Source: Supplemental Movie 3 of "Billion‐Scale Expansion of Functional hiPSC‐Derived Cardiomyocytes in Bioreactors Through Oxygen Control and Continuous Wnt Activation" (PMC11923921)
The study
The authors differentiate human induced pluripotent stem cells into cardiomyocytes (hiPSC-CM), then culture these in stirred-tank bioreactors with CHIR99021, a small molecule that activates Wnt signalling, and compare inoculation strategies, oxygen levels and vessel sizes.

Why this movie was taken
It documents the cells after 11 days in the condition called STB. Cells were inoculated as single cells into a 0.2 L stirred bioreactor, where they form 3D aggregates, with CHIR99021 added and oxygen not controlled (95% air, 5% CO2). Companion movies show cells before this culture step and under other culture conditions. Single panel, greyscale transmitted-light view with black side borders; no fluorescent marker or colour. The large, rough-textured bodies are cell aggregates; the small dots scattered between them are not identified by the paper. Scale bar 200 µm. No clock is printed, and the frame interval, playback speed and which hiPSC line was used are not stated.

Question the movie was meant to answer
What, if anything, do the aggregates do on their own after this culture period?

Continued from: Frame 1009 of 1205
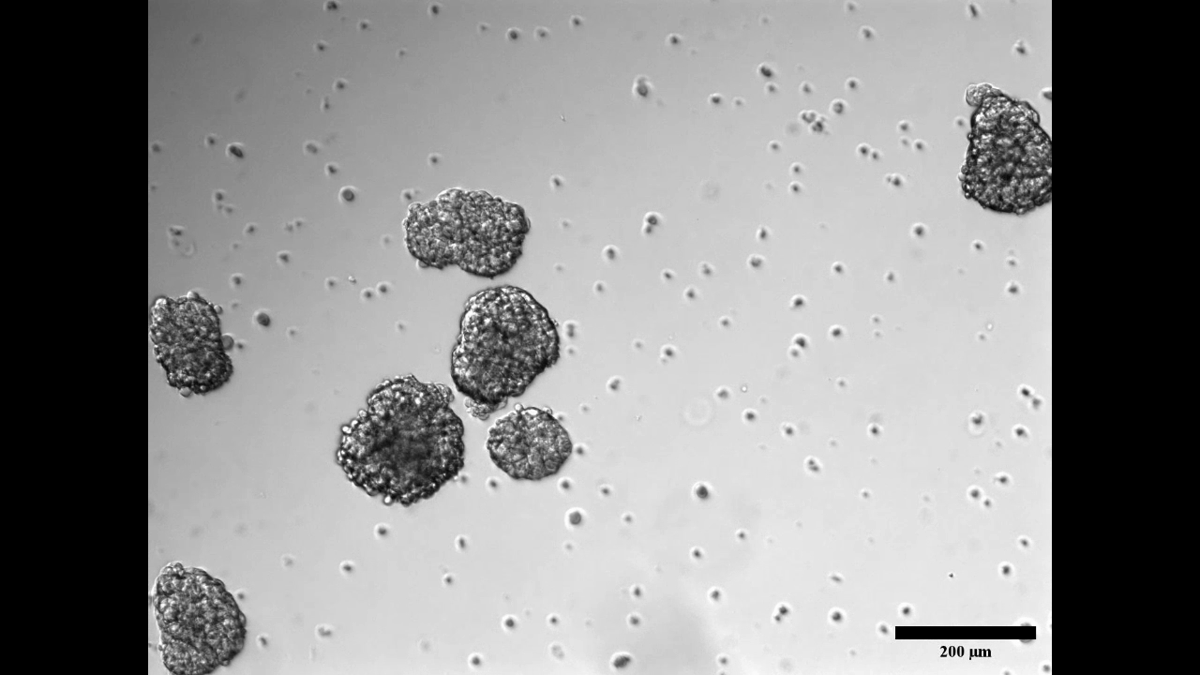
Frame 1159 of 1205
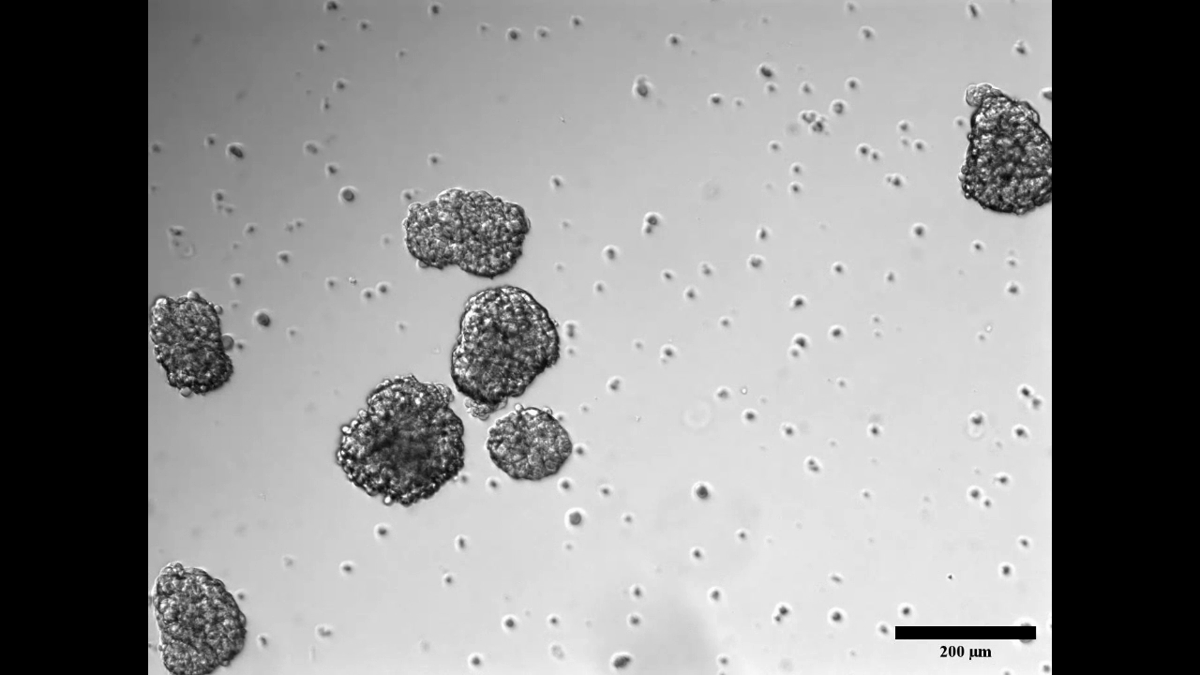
Both active aggregates beat once more, now clearly apart. The one at the lower corner starts to contract near frame 1021, peaks near 1027 and has mostly relaxed by about 1040, about 135 frames after its previous beat. The two-lobed aggregate starts near 1066, peaks near 1078 and is relaxed by about 1100. The dark crease returns and its larger lobe pulls toward the cleft, about 177 frames after its last beat.

The two-lobed aggregate's beats have kept nearly the same size and pattern of movement throughout, so the same coupled tissue seems to be recruited each time without visible fatigue. Its steady intervals fit pacemaking cells drifting to threshold at a nearly constant rate, though no voltage or calcium signal confirms this.

The darkest aggregate, its close neighbours and the waisted aggregate show no resolved contraction. They may be silent, beating less often than this movie can catch, or too weak to deform.

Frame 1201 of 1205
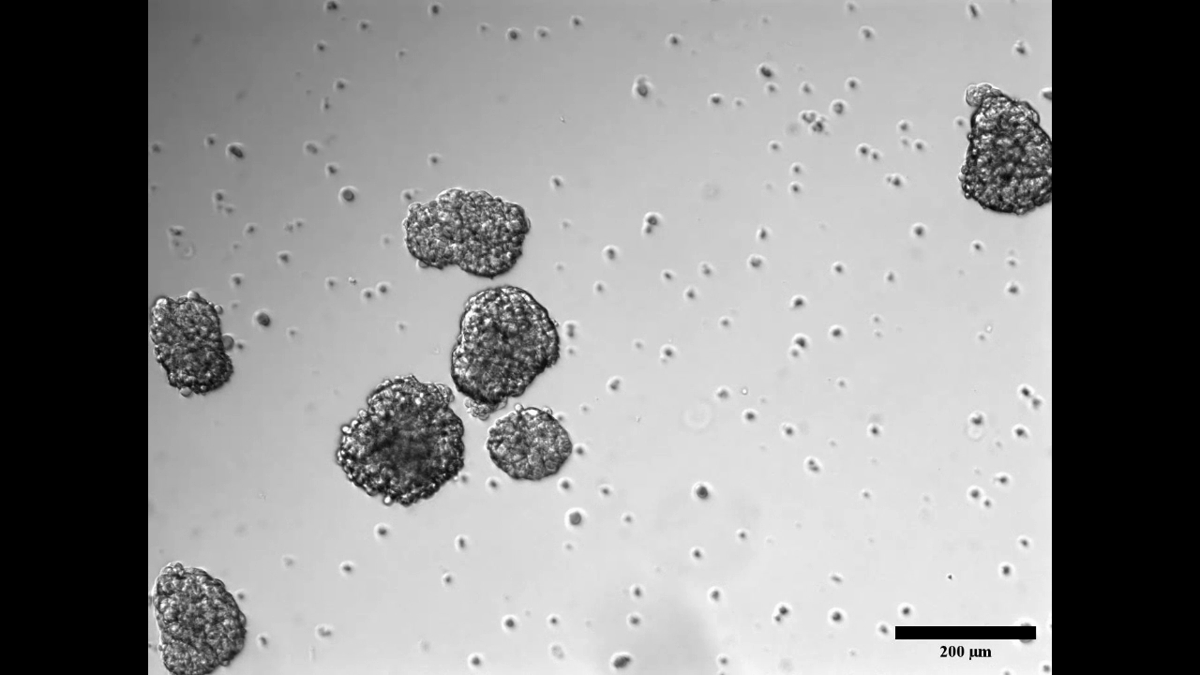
No aggregate beats between frames 1159 and 1201. The two-lobed aggregate keeps its even texture and outer rim, as expected: its intervals of about 168 to 183 frames would put the next beat after the movie ends.

The aggregate at the lower corner should have beaten by now if it had kept its usual interval of about 135 to 141 frames. It stays relaxed, so it is probably in a second long pause like the one of about 225 frames earlier. Its pacemaking is therefore less regular than the two-lobed aggregate's.

The darkest aggregate keeps its rim cells and interior folds. The waisted one shifts sideways by less than half a micrometre as a whole body, without its cells drawing together, so this is not a contraction. Whether these quiet aggregates cycle calcium without visible shortening, or are electrically silent, cannot be told without a calcium or voltage signal, and CHIR99021's role needs the companion movies.

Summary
Human cardiomyocytes have assembled into separate compact aggregates, most about 120 to 180 µm across. Two of the seven in view beat spontaneously. In other hiPSC-CM cultures, pacemaking cells depolarise on their own, gap junctions spread the signal, calcium activates sarcomeres and cadherin junctions transmit the pull.

The two-lobed aggregate is already contracted when the movie opens and relaxes by about frame 46. It then contracts six more times, peaking near frames 187, 373, 550, 736, 901 and 1078, at intervals of 168 to 183 frames. Each time its larger lobe pulls toward the cleft by up to 2 to 3 µm, a dark crease appears, and shortening is faster than release. The aggregate at the lower corner contracts seven times, peaking near 112, 253, 472, 610, 754, 889 and 1027. Its intervals are usually 135 to 141 frames, but one was about 225 and the last pause is also long. The two drift in and out of phase, so they are not driven together.

The other five show no resolved beat, only irregular sub-micrometre shifts, mostly of whole bodies. The whole field also drifts by 3 to 4 µm, with a jolt near frame 526. No fusion, compaction or obvious shedding occurred.

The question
Yes: some aggregates beat on their own after 11 days in this condition. Excitation, contraction and relaxation are intact in at least two of them, and enough cells work together to move much of each aggregate repeatedly. This fits earlier two-dimensional work in which CHIR99021-treated hiPSC-CM stayed functional [PMC11784517], although cells in mitosis take their sarcomeres apart and stop contracting for a while [PMC8880351]. Beating is slow relative to contraction time, small, and uneven between aggregates. A rate per minute cannot be given, because the frame interval is unknown. Recording temperature, also not stated, would matter, since cooling slows hiPSC-CM beating [PMC10098744]. The movie cannot say what CHIR99021 itself does. In the companion STB_Agg movie at least five aggregates beat, also at separate paces, but one field per condition cannot support a comparison.

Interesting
1. The corner aggregate skips ahead to a long pause and then resumes its usual interval, and the long gap (225 frames) is not twice the usual one. A delayed pacemaker explains this better than one dropped beat, though two competing pacemaker sites could also do it. Confidence is low, because only one complete long gap was recorded. Longer calcium or voltage imaging would show whether cells fire during the pause.

2. In the two-lobed aggregate, the larger lobe does most of the shortening and the smaller lobe is carried along in the same direction. Two fused aggregates may differ in cardiomyocyte content, or the smaller lobe may be contracting too weakly to resist. Confidence is moderate for the movement, low for the cause. Calcium imaging of each lobe, with troponin T and connexin-43 staining across the cleft, would test this.

3. Five neighbours in the same dish stay quiet through six or seven beats of the active ones. They could lack pacemaking cells, have sparse sarcomeres, contain more dividing or non-cardiac cells, or move along the viewing axis. Confidence that they did not beat strongly is high; the cause is open, and those cut by the field edge could move out of view. Electrical pacing with calcium imaging, then α-actinin and Ki-67 staining of the same aggregates, would separate these.

